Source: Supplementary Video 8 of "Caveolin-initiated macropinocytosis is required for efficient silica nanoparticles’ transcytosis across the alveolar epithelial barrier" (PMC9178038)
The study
The authors apply fluorescent amorphous silica nanoparticles, which form agglomerates, to the apical side of cultured lung alveolar epithelial cells, and use several microscopy methods to study how the cells handle them.

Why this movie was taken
It looks at particles together with the actin cytoskeleton near the basolateral (coverslip-facing) surface of living A549 cells, a human alveolar epithelial line. The cells are transfected with GFP-LifeAct, which labels F-actin (green); nanoparticles are red. Imaging is TIRF, set to illuminate less than 250 nm above the glass, so only objects within that thin layer are seen; green and red were recorded one after the other. No inhibitor is mentioned. Single panel. The yellow line is a track the authors drew for one large agglomerate. The printed clock (min:sec) runs from 00:00 to 04:35 over 56 frames, about 5 s apart. Scale bar 1 µm.

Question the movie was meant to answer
How do particles near the basolateral surface behave over time, and how are their positions and any movements related to the actin fibers?

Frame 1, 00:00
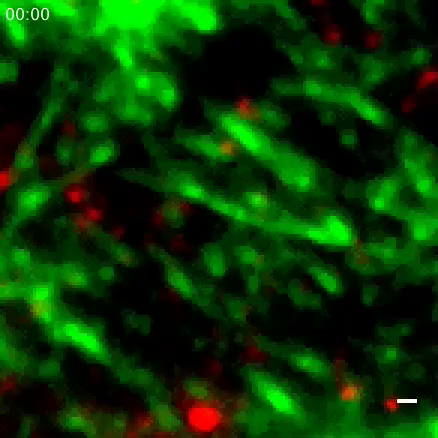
The basal cortex of an A549 cell is being filmed, the thin layer where the cell grips the glass. F-actin, reported by LifeAct, is bundled here into stress fibres. In adherent cells these are typically contractile, carrying myosin II and ending at integrin adhesions, while a finer cortical mesh fills the spaces between them. The silica was added apically, so agglomerates now within about 250 nm of the glass have probably been taken up and carried down through the cell in endosomes or lysosomes. A single frame cannot exclude particles that slipped between or beneath cells, and no membrane marker shows whether they are enclosed.

At the start, the cell has many roughly parallel bundles, several microns long, along with short actin patches and a dense actin mass at one edge. Particles are already at this surface: most sit in actin-poor gaps or against fibre flanks and ends, a few overlap actin, and one large agglomerate, over a micron wide, lies beside a fibre. Fainter particles may be smaller or higher in the evanescent field.

The movie now tests whether actin cages the particles, tethers them or guides them. Directed runs would suggest motor transport, on actin or on unlabelled microtubules; jitter would suggest confinement. Proximity alone does not show attachment.

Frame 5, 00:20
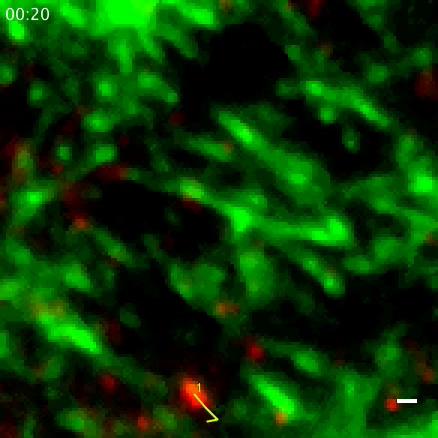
The large agglomerate has begun to move. It drifts about 0.7 µm one way until 00:10, then reverses and travels roughly 1.8 µm in 10 s (about 0.18 µm/s), roughly parallel to the nearby stress fibres (within about 15°) but in the gap between them. Two successive steps in one direction suggest a motor-driven run, although two steps cannot rule out chance drift. Such a reversal fits opposing or switching motors, on unlabelled microtubules or, through myosins, on actin; nothing here separates the two. It ends elongated along its path and overlapping the site of a small actin patch, but sequential recording of the channels makes this weak evidence of contact.

Smaller particles behave differently. Several stay put, in actin-poor gaps as well as beside fibres and at their ends, as if held or confined, while others, including one on a fibre flank, disappear within 5 s, having moved sideways or out of the illuminated layer. The main stress fibres hold position, but between them a short bundle lengthens and a diffuse actin patch broadens, so the cortex is remodelling locally.

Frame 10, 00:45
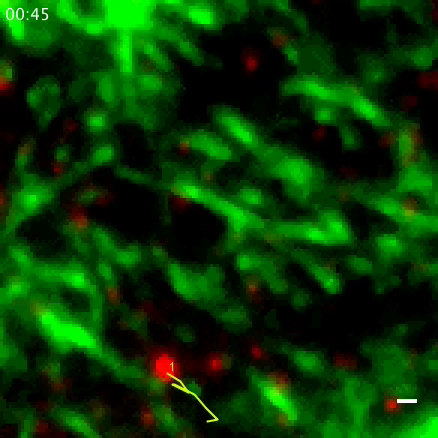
The large agglomerate is moving in a stop-and-go pattern. Its run continues at the same speed for one more step, about 0.8 µm to 00:25, making three successive steps in one direction and a directed run more convincing than chance drift. It then stalls for about 10 s beside the small actin patch before covering roughly 1.3 µm by 00:45 (about 0.13 µm/s), toward the tapering end of the neighbouring stress fibre. The track's back-step during the stall exceeds any shift of the agglomerate itself, so I would not call it a second motor reversal. Dimming during the stall and brightening afterward suggest that it rose slightly, then settled closer to the glass.

The actin patch stays behind as the agglomerate leaves, which argues against it travelling with the cargo. A temporary snag, or simple overlap, is likelier. The run resumes in the actin-poor gap, which fits microtubule motors but does not prove them.

A second particle appears beside it by 00:40, perhaps from above or split off. Several smaller particles remain nearly stationary, while the cluster at the tip of the diffuse actin patch vanishes after 00:30. The main stress fibres persist.

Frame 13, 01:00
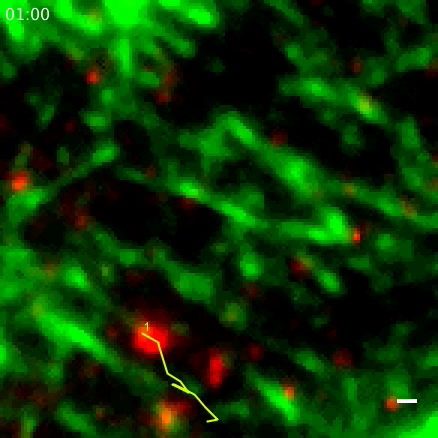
The large agglomerate slows as it passes deeper into the space between stress fibres. It covers about 0.9 µm in the first 5 s, near its earlier run speed, then only about 0.4 and 0.25 µm in the next two steps. The fast step veers obliquely away from the neighbouring fibre, so that fibre is unlikely to be its rail; a microtubule crossing the gap would fit but is unlabelled. It slows between two faint actin patches already present at 00:45, which might obstruct it, though motor detachment could look the same. Its signal broadens and brightens, suggesting that it settles closer to the glass or gathers material. The last track step overstates its displacement.

The neighbouring particle does not follow, so the two are not rigidly linked; it brightens and elongates, perhaps as another particle joins it. Elsewhere, a particle apparently moves about 1 µm toward an actin bundle, then slows. A new cluster overlapping actin appears at 01:00, probably arriving from above or the side. The main stress fibres persist.

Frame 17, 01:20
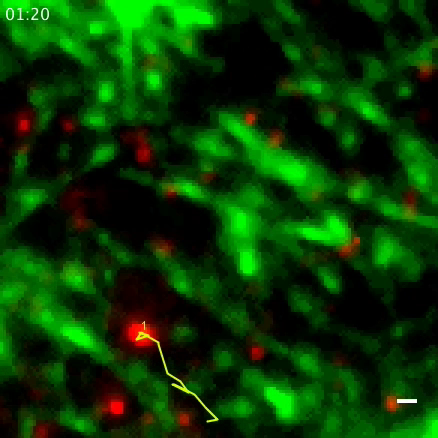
The large agglomerate has switched from directed travel to confinement. It moves about 0.4 µm by 01:05, hardly shifts until 01:15, then makes another small step, as if its motors had disengaged or were in a tug-of-war, or something unlabelled were holding it. No LifeAct-rich shell forms around it, and the nearest actin patch lies about 2 µm away, so the idea that patches obstruct it now looks weaker. Its broadening at 01:00 was brief: it is compact again by 01:05, so a change in depth or passing overlap fits better than lasting gain of material.

The neighbouring particle twists, dims and is gone by 01:15, while a small actin patch beside it remains. A particle leaves the hooked actin tip by 01:10, and particle signal returns there by 01:20, so these sites hold cargo only temporarily. Other particles stay fixed, even in gaps.

The cortex keeps remodelling independently: a short patch thickens into a bundle crossing the fibre axis, with no particle on it.

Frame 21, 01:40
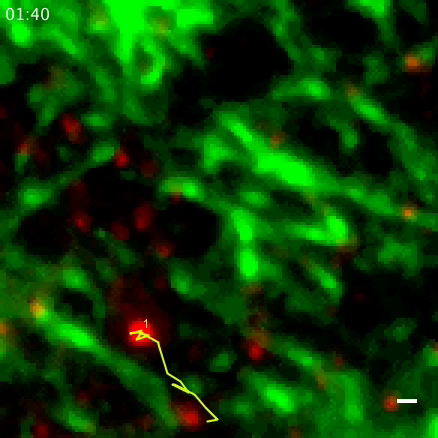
The large agglomerate remains confined, so its directed run has not resumed. It jitters by up to about 0.5 µm between frames but ends within roughly 0.1 µm of its starting point, still without a distinct LifeAct shell, as expected for cargo that is tethered, crowded or in a motor tug-of-war.

Smaller cargo turns over in seconds at some sites. A cluster beside a short bundle's end appears by 01:25, holds at 01:30 and is nearly gone by 01:35, while signal at the hooked actin tip dims, returns and dims again. Other sites keep their cargo: signal that has flickered at one stress fibre's end since the start brightens again from 01:30, without changing place, so changes in depth are likelier than fresh arrivals there. Particles also gather in an actin-poor gap, so actin contact is not required for arrival.

At the dense actin mass, particles present from 01:25 fade by 01:40 as actin curves around their site. This could be an actin coat or chance cortical remodelling; one frame cannot decide. Elsewhere, the short bundle lengthens and the main fibre becomes continuous with a neighbouring bundle.

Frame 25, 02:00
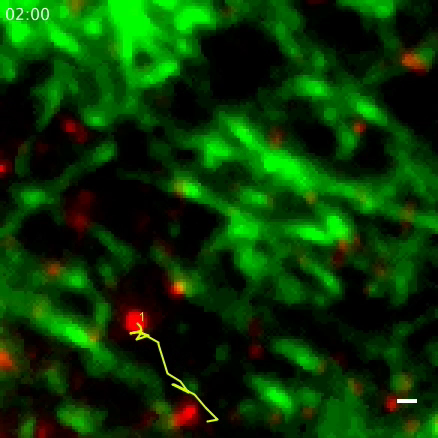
The large agglomerate is no longer just jittering: it creeps about 0.6 µm in 20 s (roughly 0.03 µm/s), broadly onward from its earlier run but about five times slower. The main stress fibres hold position, so neither stage drift nor whole-cortex flow explains this. Slow drag against a tether, weakly engaged motors or shifting confinement would all fit. It still has no LifeAct shell.

Smaller cargo keeps turning over. Particle signal at one short fibre's end brightens at 01:45 and 01:55 but is weak between, while a cluster at another's tip appears at 01:50 and is largely gone by 02:00. At a third short fibre, near the agglomerate, signal climbs steadily at the tip from 01:50 to become bright at 02:00, as if cargo were settling toward the glass or accumulating there. A bright particle in an actin-poor gap lasts only one frame, but gaps elsewhere hold fixed particles, so these few visits do not show that fibre ends retain cargo longer.

At the dense actin mass, particle signal beside the curved actin fades after 01:45, yet an actin-rimmed hole remains. This weakens the idea of a particle coat and favours cortical remodelling. The transverse bundle that formed earlier fades by 02:00, either disassembling or lifting from the glass.

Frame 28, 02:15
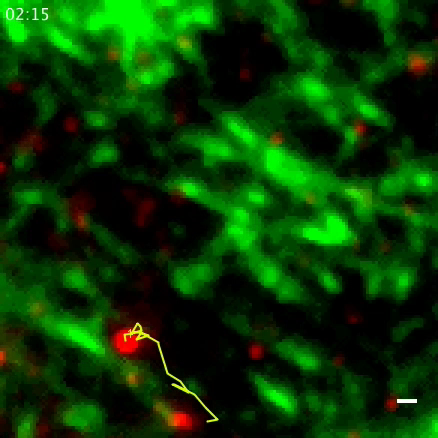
The large agglomerate loses its forward drift and turns toward the neighbouring stress fibre. It steps back about 0.8 µm by 02:05, briefly elongated along that path, then about 0.4 µm to near the fibre's end, and finally a similar distance partly away. This weakens my reading of the earlier creep as continued slow transport; wandering in a loose confinement, or opposing motors, fits better. Nearing the fibre end without staying closest to it gives no sign of capture.

At the short fibre's tip, particle signal fades from 02:05 and is gone by 02:15, while the thin fibre is replaced by a compact actin patch. Actin might be pushing or releasing cargo there, but a nearby bundle also consolidates with no obvious cargo on it, so independent cortical remodelling is equally plausible. A particle brightens in an actin-poor gap at 02:05, then dims and spreads by 02:15, while several others beside fibres hold position: residence time is not set by actin proximity alone.

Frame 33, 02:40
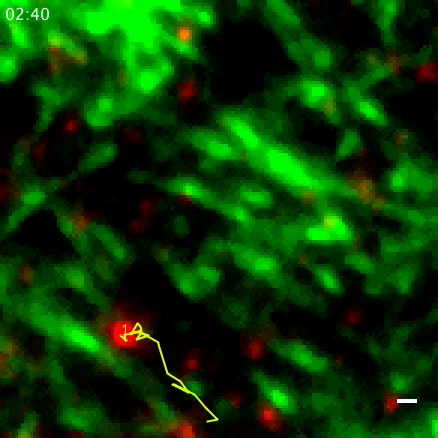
The large agglomerate wanders less and parks near the end of the neighbouring stress fibre's bright part, taking steps of less than about 0.4 µm within a patch about 0.6 µm across over 25 s. Last time I saw no sign of capture there; this longer stay makes tethering near the fibre end more plausible. It was similarly confined earlier, farther from any fibre, so inactive motors or an unlabelled tether remain just as likely, and still no LifeAct shell forms.

Smaller cargo does not favour one actin setting. One particle brightens and stays on a projection of the dense actin mass, and another persists at the main bundle's flank, but a third comes up in the actin-poor gap by 02:25 and is still there at 02:40, almost in place, as if arriving from above. At the main bundle's end, particle signal flares at 02:25, then spreads and dims.

The oblique bundle joining the main fibres loses its dense centre after 02:20. A particle flashes beside it only at 02:30, after thinning began, so it probably did not trigger the remodelling.

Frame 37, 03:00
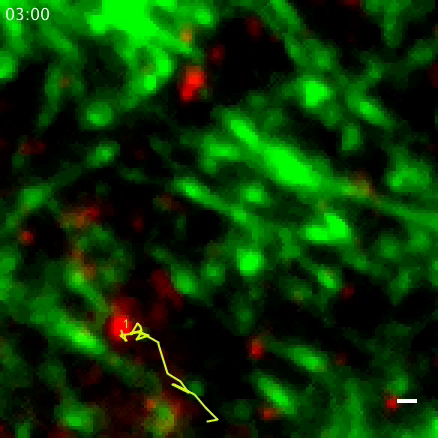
The large agglomerate is still confined. It moves about 0.4 µm by 02:50, then stays nearly still near the stress fibre's end. The longer stay strengthens the case for a tether or physical barrier over motor transport, but no distinct LifeAct shell forms. A second particle shows beside it only at 02:50, and fainter signal then extends from its other flank. This is probably brief cargo encounters or changes in depth, with no lasting fusion evident.

Other cargo still lacks a single actin preference. The particle on the dense actin mass's projection, which I described as staying, now dims, while signal in the neighbouring actin-poor gap returns by 02:50 and becomes large and elongated by 03:00, suggesting gathering or settling toward the glass. One particle persists near a short bundle's end; another beside a neighbouring bundle fades.

An oblique actin bundle condenses into a compact patch by 02:50 with no clear particle on it, again favouring independent remodelling. Elsewhere, a new patch overlaps diffuse particle signal, so local actin recruitment there remains possible.

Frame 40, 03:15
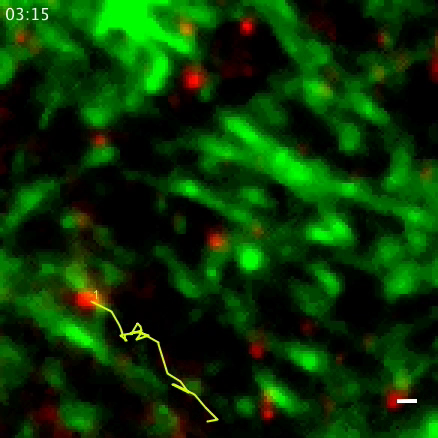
The large agglomerate breaks out of its confinement and resumes directed travel. It moves about 0.3 µm, then 0.7 µm, then roughly 1.3 µm in successive steps, the last near 0.25 µm/s and the fastest single step so far. Its heading bends by about 25–30° in the last step, toward the axis of the stress fibres beside it. This acceleration in a persistent direction suggests re-engaged motors or a released tether. It argues against a permanent tether or fixed barrier at the earlier stop.

The run takes it from the short stress fibre's end onto its flank, so it overlaps actin from 03:10, and the fibre's distal end is no longer distinct there by 03:15. Together with the turn toward the fibre axis, this makes myosin transport along actin more plausible than before, but a parallel microtubule or local fibre disassembly also fits. The main fibres hold position, excluding drift.

The faint signal at its flank largely disappears by 03:05, supporting a brief encounter. The elongated gap particle is already compact again, so I retract lasting gathering. Another particle brightens beside a compact actin patch at 03:15, while one in an open gap brightens progressively, so arrival still does not require actin.

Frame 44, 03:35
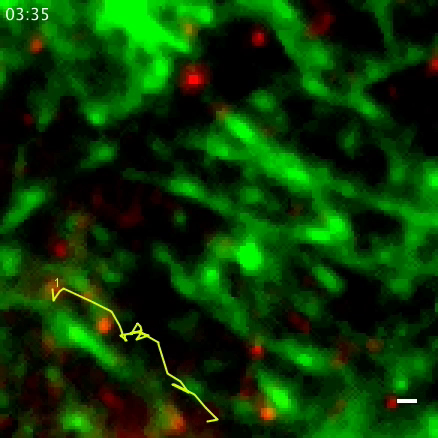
The large agglomerate finishes its run with its fastest step yet, then stalls and probably leaves the basal layer. It covers roughly 1.6 µm by 03:20 (about 0.33 µm/s), passing the short fibre's distal end into a zone of diffuse F-actin. That weakens the short fibre as its only rail, but the agglomerate stays alongside the larger neighbouring stress fibre and closes on its far end. Since 00:10 its net path, about 10.5 µm, has run within a few degrees of that fibre's axis, mostly 1–2.4 µm to one side. Guidance by the fibre system therefore fits, through myosins or through microtubules running parallel to it; most of the path shows no direct contact. The agglomerate dims at 03:25 and is only a faint haze by 03:30. Rising out of the evanescent field is likelier than disassembly, and the later track wiggles are too poorly supported to count as movement.

A compact particle appears behind it beside the fibre at 03:30 and is still there at 03:35. It could be a fragment, but separate cargo arriving is at least as likely.

Beside the compact actin patch, the particle holds until 03:25, then fades as LifeAct signal strengthens at its site. Actin may be displacing it, or filling the space it leaves. At the main bundle's flank, particles visit for only 5–10 s, whereas the bright one beside the dense actin mass stays throughout.

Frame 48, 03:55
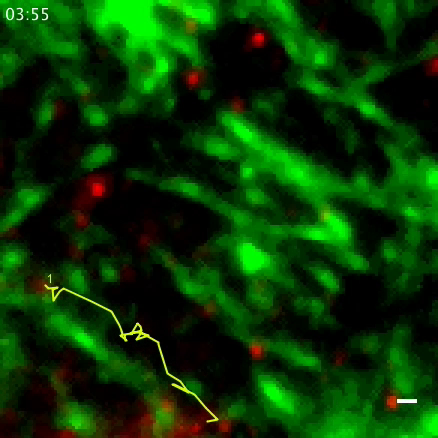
The large agglomerate stays stalled near the edge of the evanescent layer. Its haze sharpens into a brighter spot at 03:45, then fades again by 03:55. Bobbing toward and away from the glass explains this better than disassembly, though another particle passing could look similar, and no lateral run resumes.

The compact particle behind it disappears by 03:45. At a short bundle's end, signal swells at 03:45 as the actin there broadens, but is gone by 03:50 while the bundle remains. One particle sits where a tapering fibre now ends, joined only briefly by a neighbour. It has held that spot to within about 0.1 µm since the start, mostly in an actin-poor gap, and the fibre's tail has only recently extended to it. Here actin came to the cargo, so the contact cannot be what first held it.

Particles visit actin and gaps alike. Signal on the V-shaped actin and two gap particles beside it peak around 03:50; by 03:55 the gap signals are nearly gone and only a trace remains on the actin. Another brightens in a separate gap. At the main bundle's tip, overlapping signal gives way to a particle about 1 µm beyond, possibly leaving the fibre or newly arriving. The main fibres persist, so cargo turnover does not require their disassembly.

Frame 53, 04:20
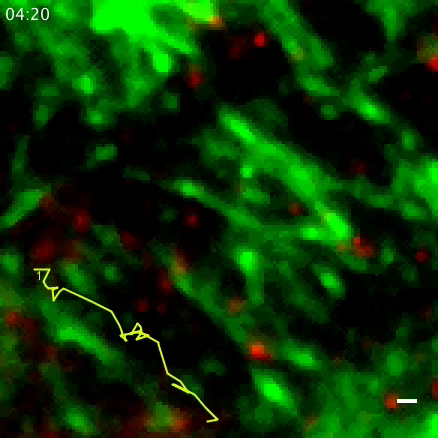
The large agglomerate returns toward the glass without regaining its run. Its signal strengthens by 04:05 about 0.8 µm from the faint haze it had become, stays there to 04:15, then dims and spreads by 04:20. This reappearance favours vertical movement over disassembly, although the last track steps rest on diffuse signal.

The bright particle in the gap vanishes between 04:00 and 04:05. A dimmer one then appears beside a nearby short actin patch, shifts to the tip of the thin fibre by 04:10 and pauses until 04:15; a particle lies across that fibre at 04:20. These could be one fast traveller (about 0.5–0.7 µm/s, plausible for microtubule motors) or separate cargo, since frames 5 s apart cannot link them.

Fibre ends also hold cargo: a particle remains beyond the V-shaped actin from 04:05, and another persists near a short bundle's end. At the tapering fibre, signal peaks at 04:10, then weakens. The compact actin patch shrinks without obvious cargo, so remodelling still looks largely independent.

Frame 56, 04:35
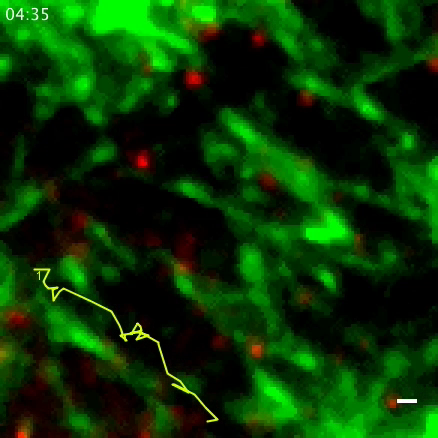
The large agglomerate ends the movie without another run: its signal stays diffuse through 04:25 and is barely recognisable by 04:35. Rising out of the evanescent layer remains likelier than disassembly.

Smaller cargo still mixes holding with brief mobility. One particle stays at the tapering fibre's end. Another at a short bundle's end, fixed there since the start, is joined by a neighbour at 04:25 and is single again by 04:35, so lasting fusion is unlikely. Beside the dense actin mass, a particle brightens in place by 04:30, as if settling toward the glass. In a gap, signal appears to advance parallel to a fibre at roughly 0.3–0.4 µm/s, plausible for motor transport, but neighbouring particles make the link uncertain. A bright particle also appears in an open gap at 04:35.

The particle beyond the V-shaped actin holds until 04:30, then fades as actin condenses there; displacement or coincidence could explain this. Overall, some particles stay fixed for the whole movie, both near fibre ends and in gaps, and no stable actin cage forms. The large agglomerate's runs followed the stress fibres' direction, mostly without touching them. Myosins, or unlabelled microtubules parallel to the fibres, remain plausible and unseparated here.

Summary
The basal cortex of the A549 cell holds silica cargo, probably in endosomes or lysosomes although no membrane marker shows this, among contractile stress fibres and a changing finer actin network. The large agglomerate alternated between runs and confinement. It ran from 00:10 to 00:25, stalled, and ran again from 00:35 until about 00:55 (0.13–0.2 µm/s), then jittered, crept and wandered within about 1.5 µm until 03:00. It ran again from 03:05 to 03:20 at up to about 0.33 µm/s. It then stalled, dimmed, partly reappeared around 04:05–04:15, and was barely recognisable by 04:35, more likely leaving the evanescent layer than disassembling. Of the smaller particle signals, most were seen for a single frame, about 18 kept their place for a minute or more, and at least three stayed throughout. Main fibres held position, excluding stage drift, while short bundles and patches assembled and faded, mostly without obvious cargo. Motor-driven runs between episodes of tethering or crowding fit best.

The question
The movie answers this partly. Particle behaviour is clear: intermittent runs, long confinement, fixed particles and rapid turnover. Two relations to actin emerge. First, the large agglomerate follows the direction of a stress fibre: from 00:10 to 03:20 it travels about 10.5 µm net, within a few degrees of the axis of the neighbouring fibre and along its visible length, mostly 1–2.4 µm to one side. It overlaps a short fibre's flank only at 03:10–03:15. So it moves along the fibre system, but direct riding on a LifeAct-visible bundle is not shown, and no lasting actin shell forms. Second, the smaller particles show no general preference for actin: the LifeAct signal beneath them is no higher than at randomly shifted positions, a test that would have detected about one particle in five moving onto a bundle.

The motor is not identified here. In the companion TIRF movies of A549 cells labelled for Rab6A, about three quarters of particle signals are still in place 5 s later with the myosin II inhibitor blebbistatin, against almost none without it. One field each, with different particles, suggests rather than proves that myosin II contributes. Microtubules often parallel stress fibres and remain possible. Sequential channels, 5 s sampling and one tracked agglomerate limit the conclusion.

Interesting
Some particles hardly move: at least three keep their place from start to end within about 0.1 µm, all in low-actin spots. They could be docked cargo or silica stuck to the glass beneath the cell. The immobility is clear, its cause unknown. A membrane marker or a dye confined to the extracellular space could separate these.

One of these fixed particles looks late in the movie like cargo held at a fibre's end, but it was there from 00:00, and the fibre's tail reached it only around 03:30–03:50. Proximity can therefore arise because actin grows toward cargo. In HeLa cells, carriers use microtubules to reach secretion hotspots beside focal adhesions (PMC6605799), so capture near fibre ends is still worth testing with paxillin and tubulin labels and nocodazole or blebbistatin in this same assay. I am sure of the order of events at this one site, unsure how general it is.

The large agglomerate fades and partly returns (03:25–04:15), suggesting vertical movement near the basal membrane, possibly relevant to transcytosis; in mouse lung, silica agglomerates have been seen crossing the alveolar epithelium (PMC6768543). I am moderately sure of vertical movement; no release is shown. Alternating TIRF and widefield imaging would test depth, and basolateral collection on permeable filters would test release.

